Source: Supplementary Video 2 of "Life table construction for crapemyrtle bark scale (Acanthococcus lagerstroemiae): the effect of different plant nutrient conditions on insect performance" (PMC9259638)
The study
The authors rear this scale insect, a piercing-sucking plant feeder, on rooted Lagerstroemia fauriei 'Fantasy' cuttings in small petri-dish chambers at 25 °C. They follow individuals daily under a stereomicroscope to document developmental stages and build a life table under three plant nutrient conditions (water, 0.01MS, 0.1MS agar).

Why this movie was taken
It is part of the basic description of the life history and shows one live second-instar nymph (N2). These nymphs feed through stylets inserted into the plant. Single colour view, with no fluorescent marker, labels, clock or scale bar; colours are natural. The paper describes a stereomicroscope with a colour camera for its photographs, but does not give settings for this movie. The nutrient condition, frame interval, playback speed and scale are not stated. Nothing in the frames labels the nymph. Many frames are repeats.

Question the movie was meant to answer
What, if anything, does the nymph do with its body, mouthparts and position on the plant during the recording?

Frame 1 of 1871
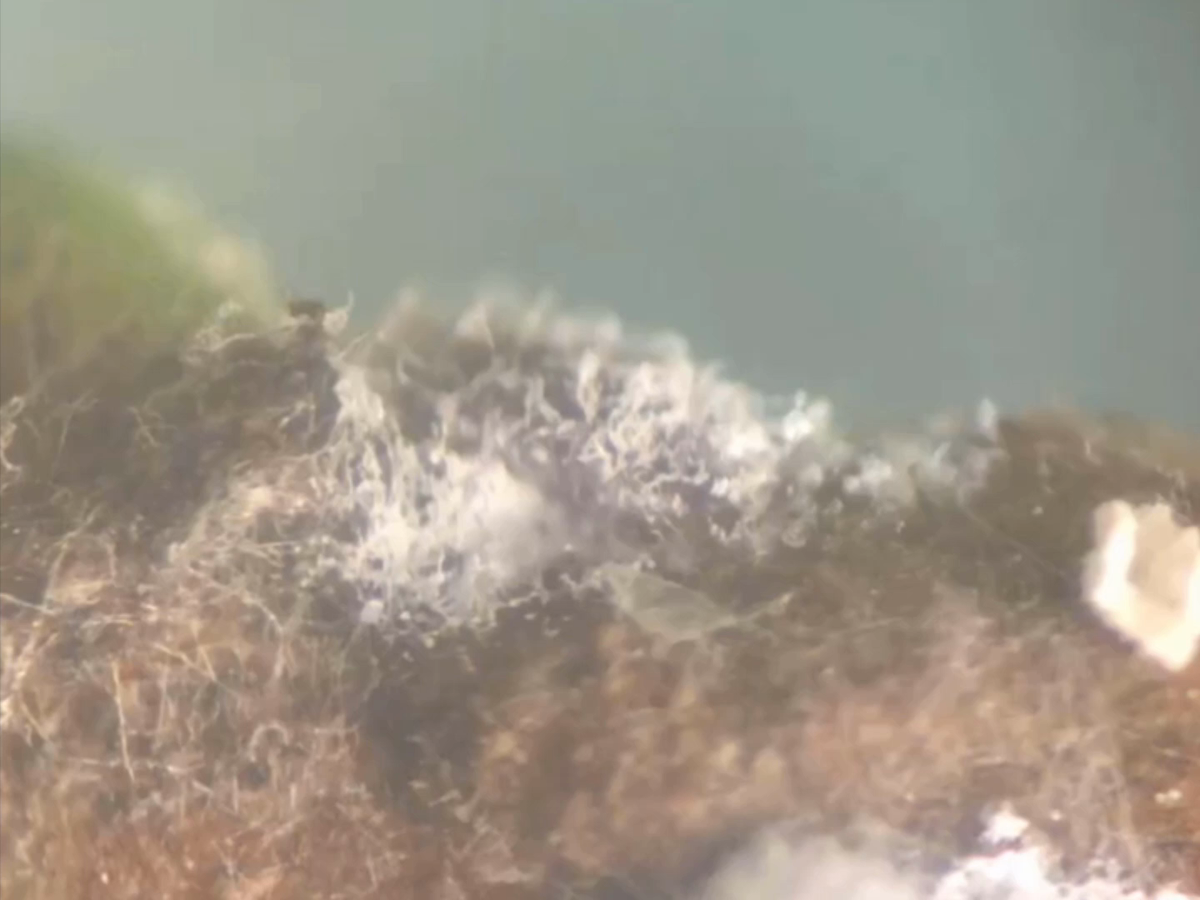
The insect here is probably the low mound on the crapemyrtle bark, a second-instar nymph of a felt scale that lives by drinking from the plant. From other work on scale insects, hair-thin stylets are threaded from a short labium on the underside of the head into the plant's tissues; feeding sites of this species are usually attributed to phloem, and muscular pumps in the head draw in the sap. Epidermal glands open through pores and ducts and extrude wax as curled filaments, which limit water loss, keep honeydew off the cuticle and deter enemies. Unlike armoured scales, felt scale nymphs keep their legs and can withdraw the stylets and walk to a new site.

The mound carries a dense coat of short, curling white filaments over a purplish-grey surface, which fits wax over a pigmented cuticle. The finer threads across the neighbouring bark could be shed wax, fungal hyphae or plant fibres. No legs, antennae or stylets can be seen, as expected if they are tucked beneath the body, so a single frame cannot tell whether it is feeding, or even alive. The movie tests this: body flexing, leg movement or displacement relative to the bark would show an active nymph, whereas a fixed position would fit, without proving, settled feeding.

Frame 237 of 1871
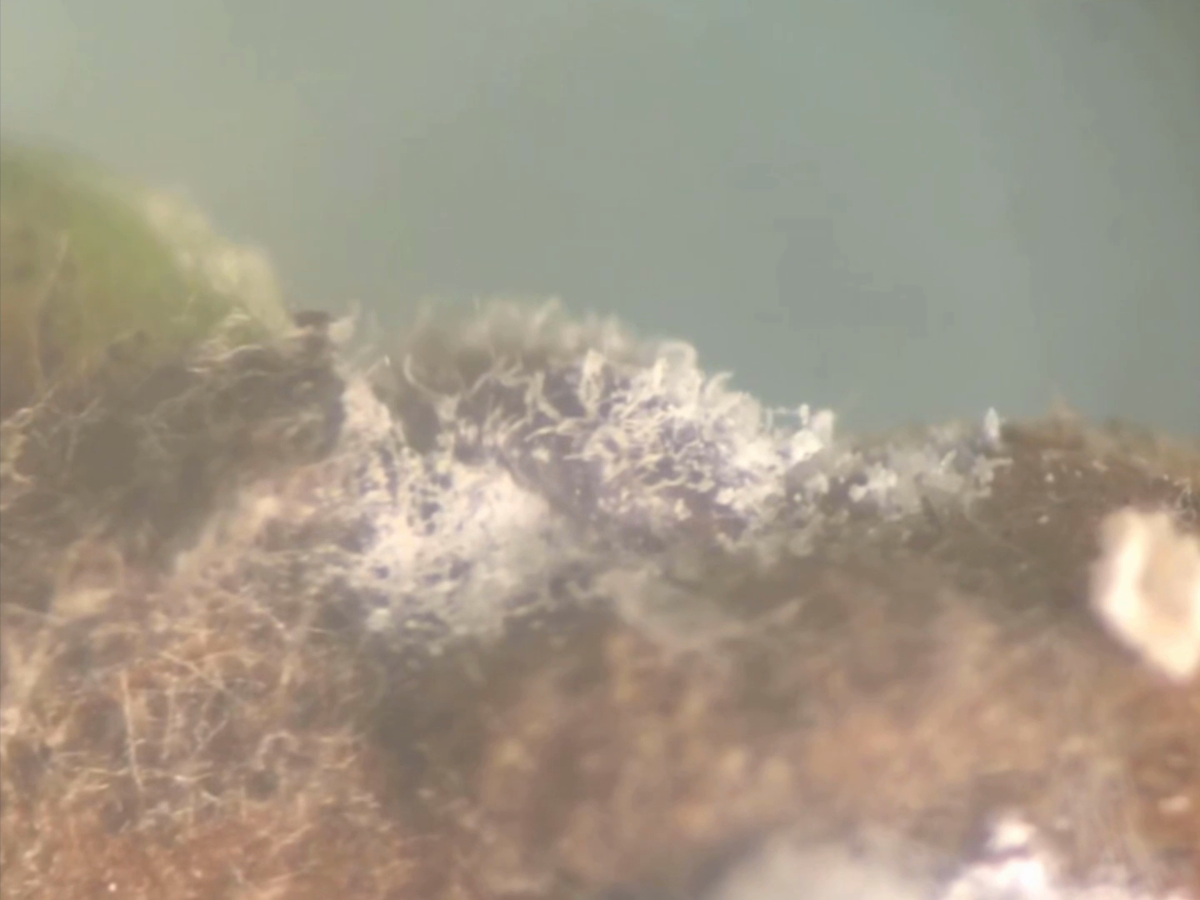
The nymph is alive and flexing its body without walking away. Its wax-covered back see-saws against bark landmarks that stay put. Midway through the interval, the end nearest the dark bark nub rises and reaches toward it, then settles back, while the upright tuft farther along rides low and lifts only toward the end, by about a twentieth of the visible body length. The wax on the far slope shifts too, by roughly half as much. Refocusing early in the interval sharpens the filaments and makes the dark cleft beside this end clearer, but it would not swing one end of the body and bring it back.

Body-wall muscles working against fluid pressure probably drive this flexing, and the filaments ride passively on the cuticle. The bending could be an adjustment of posture, a reaction to light or handling, or part of probing; the mouthparts are hidden. Something beneath the body, stylets or gripping legs, probably holds it while the trunk tilts, though I cannot tell which end is the head. The waxy patch below keeps its position, so it may be shed wax or a second insect rather than part of this body.

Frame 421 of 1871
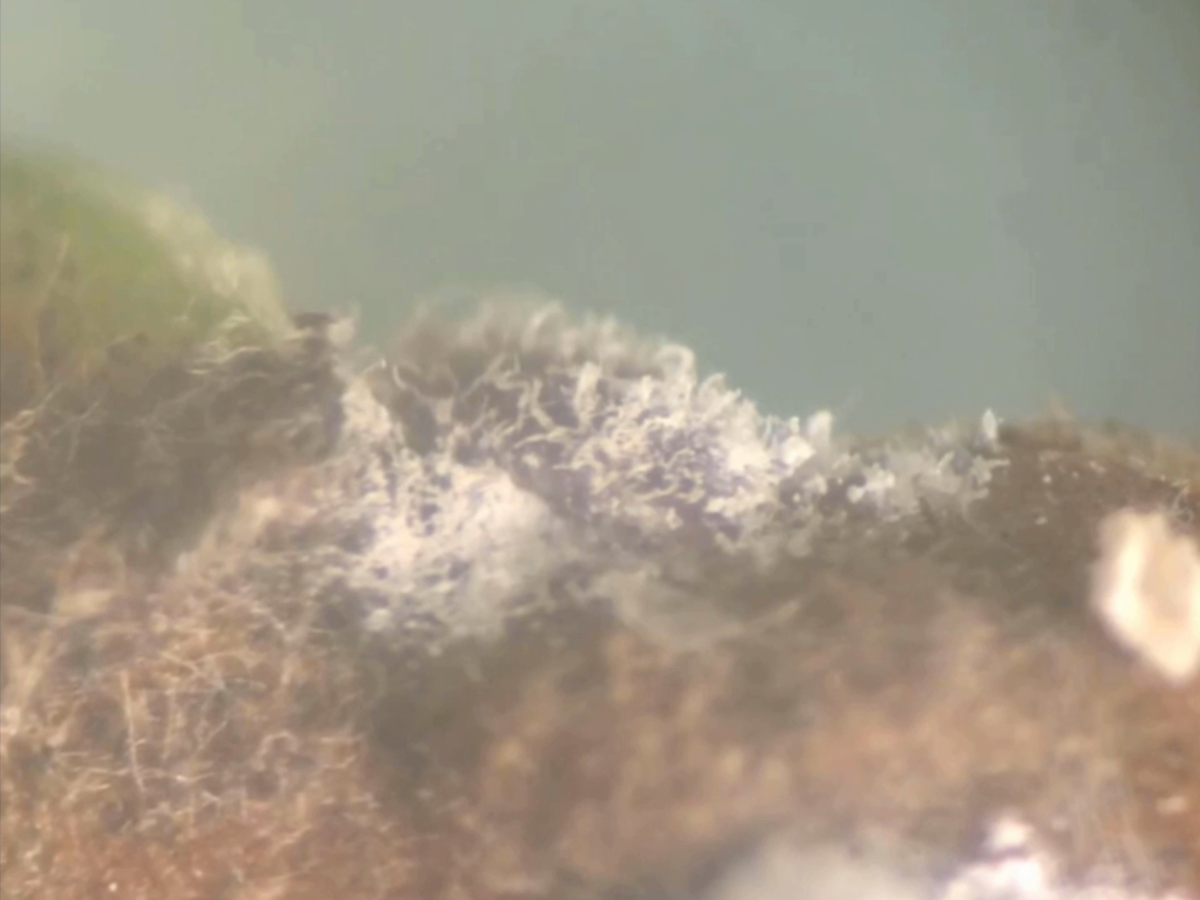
The nymph keeps rocking in place. The end beside the bark nub lifts and tips toward the nub, draws back, then reaches forward again higher, drops back abruptly within a few frames, and by the current frame has eased to a rounded crest. The far slope takes part: it draws toward the nub about as far as the rest of the back, though it rises and falls less. The net shift is only about a fiftieth of the visible body length, so the nymph gains almost no ground. Air movement is an unlikely cause, because the crest filaments swing together while the bark threads and the wax tuft beyond the far slope stay put.

Repetition argues for self-generated muscle activity rather than a single startle, although continuing light or handling could still prompt it. Muscles probably tilt and slide the trunk over a held underside, with fluid pressure and cuticle elasticity helping to restore its pose. Probing, bracing with the hidden legs, or raising the abdomen to void honeydew would all fit; no droplet, leg or stylet is visible to decide between them. The lower waxy patch still does not join in, so it remains probably separate.

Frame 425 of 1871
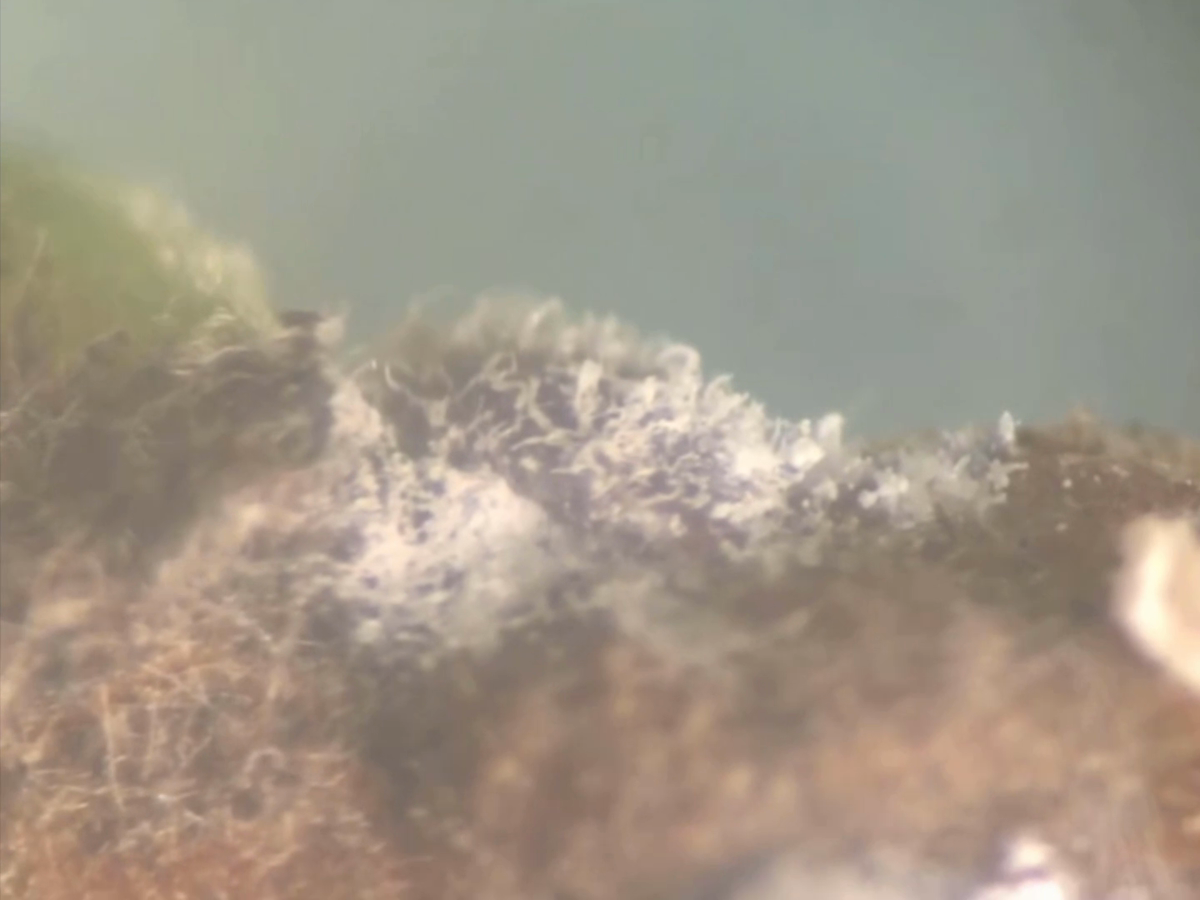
The nymph holds its pose through this very short interval, with no new flexing or step along the bark. Its wax coat, the cleft beside it and the lower waxy patch keep the same arrangement. The bark nub, the far wax tuft and the pale fragment spread outward together from the middle of the view, as a change of focus or magnification would produce, so this spreading is not the body stretching or the nymph creeping.

The pause fits a resting phase between the bouts of rocking seen earlier, with the body muscles probably holding or relaxed, but it is too brief to show that rocking has ended. Feeding could continue through such stillness, because the muscular pump in the head need not move the back. With the mouthparts hidden beneath the body, the stillness neither confirms nor excludes that the stylets are inserted.

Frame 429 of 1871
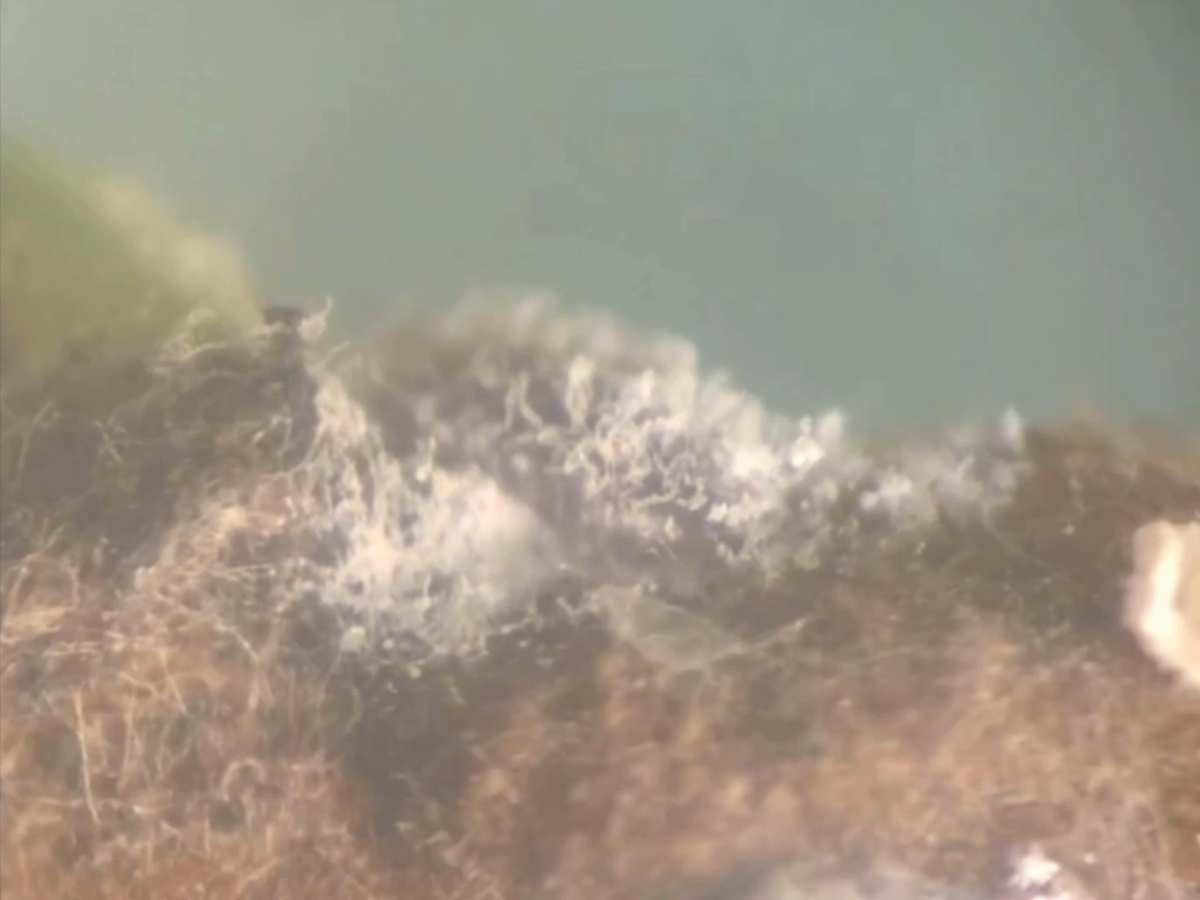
The nymph shows no new flex or step in this very short interval, so the pause in its rocking continues. Its back keeps the same rounded outline and its far slope stays at the same place on the bark. The crest filaments look softer and thicker only because focus has moved to the nearer bark, so they have not been shed or newly secreted.

The nearer plane helps explain the surroundings. Fine threads run from beneath the bark nub down into the lower waxy patch, tying it to the bark on that side. This slightly favours a mat of shed wax caught among fibres or hyphae, although a second, settled insect beneath it is not excluded. A thin, translucent flake below the nymph was already present as a pale blur; it could be loose bark, a wax sheet or a cast skin from a moult, but no segments or legs identify it. The nymph's mouthparts and legs remain hidden, so feeding is still undecided.

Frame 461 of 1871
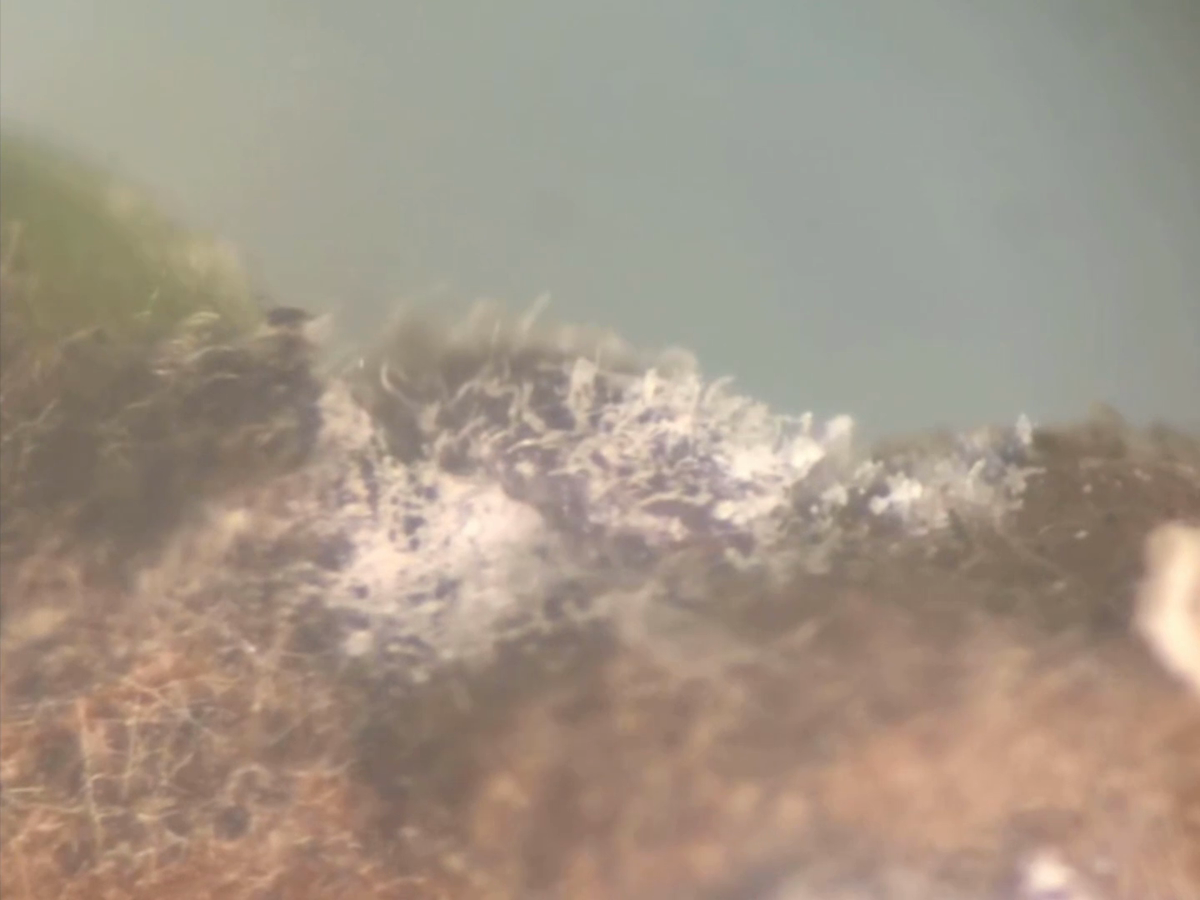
The nymph makes another lift-and-lower cycle between these two frames, so the stillness was brief. Its back rises, most strongly around the upright tuft, where the gain is roughly a twentieth of the visible body length, with the near flank and the end beside the nub following and the far slope lifting least. It then sinks back to almost the same pose by the current frame, so the start and end look alike. The lower waxy patch and the far tuft hold their places throughout. Focus and magnification also change, but they cannot raise the body alone and lower it again.

The movement fits body-wall muscles, perhaps with the hidden legs, lifting the trunk over a held base. The sharper view shows that the nymph's wax is a loose coat of separate curls, with purplish body surface between them; such a coat would probably bend with the cuticle without stiffening it. The lower patch is more compact, with dark, purplish gaps that could be shaded bark or another insect's cuticle. Settled feeding, probing and posture adjustment all stay possible while the mouthparts are hidden.

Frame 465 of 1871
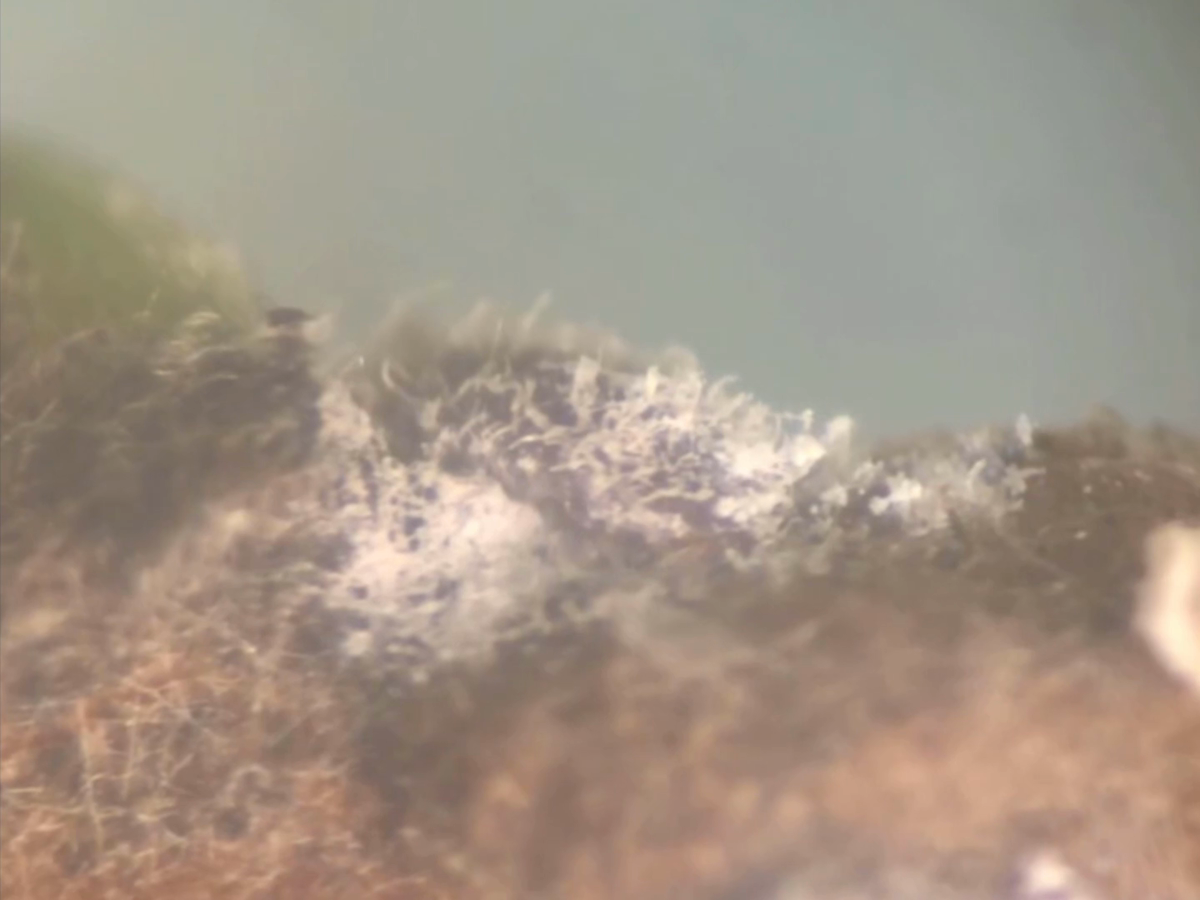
The nymph makes a small upward twitch across these few frames, without a step along the bark. The curls on its crest, near flank and far slope all lift by about one hundredth of the visible body length and shift a little away from the nub, while the lower waxy patch, the far tuft and the translucent flake do not move at all. The shift is small, but these still landmarks rule out a change of view, so the rocking is continuing in small strokes.

Body-wall muscles are probably raising the trunk slightly over its hidden legs or mouthparts. A small reddish-brown area lies under the nymph's lower edge, beside a purplish gap in its wax. It could be bark showing through, part of the underside or a limb; no joints are resolved. The lower waxy patch stays still while its neighbour moves, which again favours its being separate from this body. Feeding remains possible but unseen.

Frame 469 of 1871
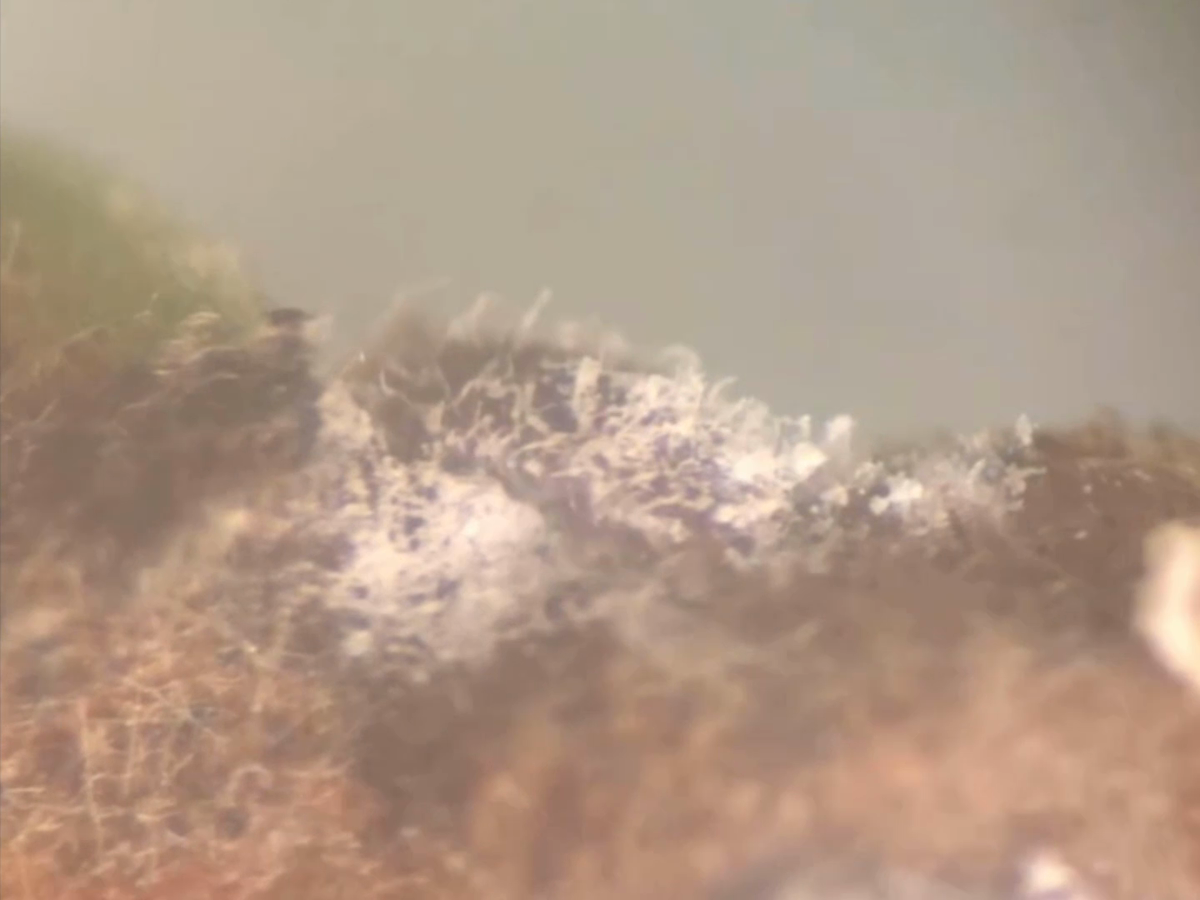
The nymph dips back over these few frames, reversing the small lift just before. The curls on its crest, near flank and far slope all sink together, by between one and two hundredths of the visible body length, while the lower waxy patch and the tuft beyond the far slope hold still. It takes no step along the bark. Its surface looks warmer in tone, but bark and empty background shift the same way, so this is camera colour balance and not a change in cuticle pigment or wax.

Such small up-and-down strokes fit alternating contraction and relaxation of trunk or leg muscles over a held underside, and sap uptake could continue or stop unseen. The wax beyond the far slope is made of short clumps and beads with dark, purplish-grey gaps, unlike the longer curls on the nymph's crest. It could be shed or broken wax lying on bark. Because such gaps occur there too, the gaps in the lower patch say little about whether an insect lies beneath it; independent movement would be better evidence.

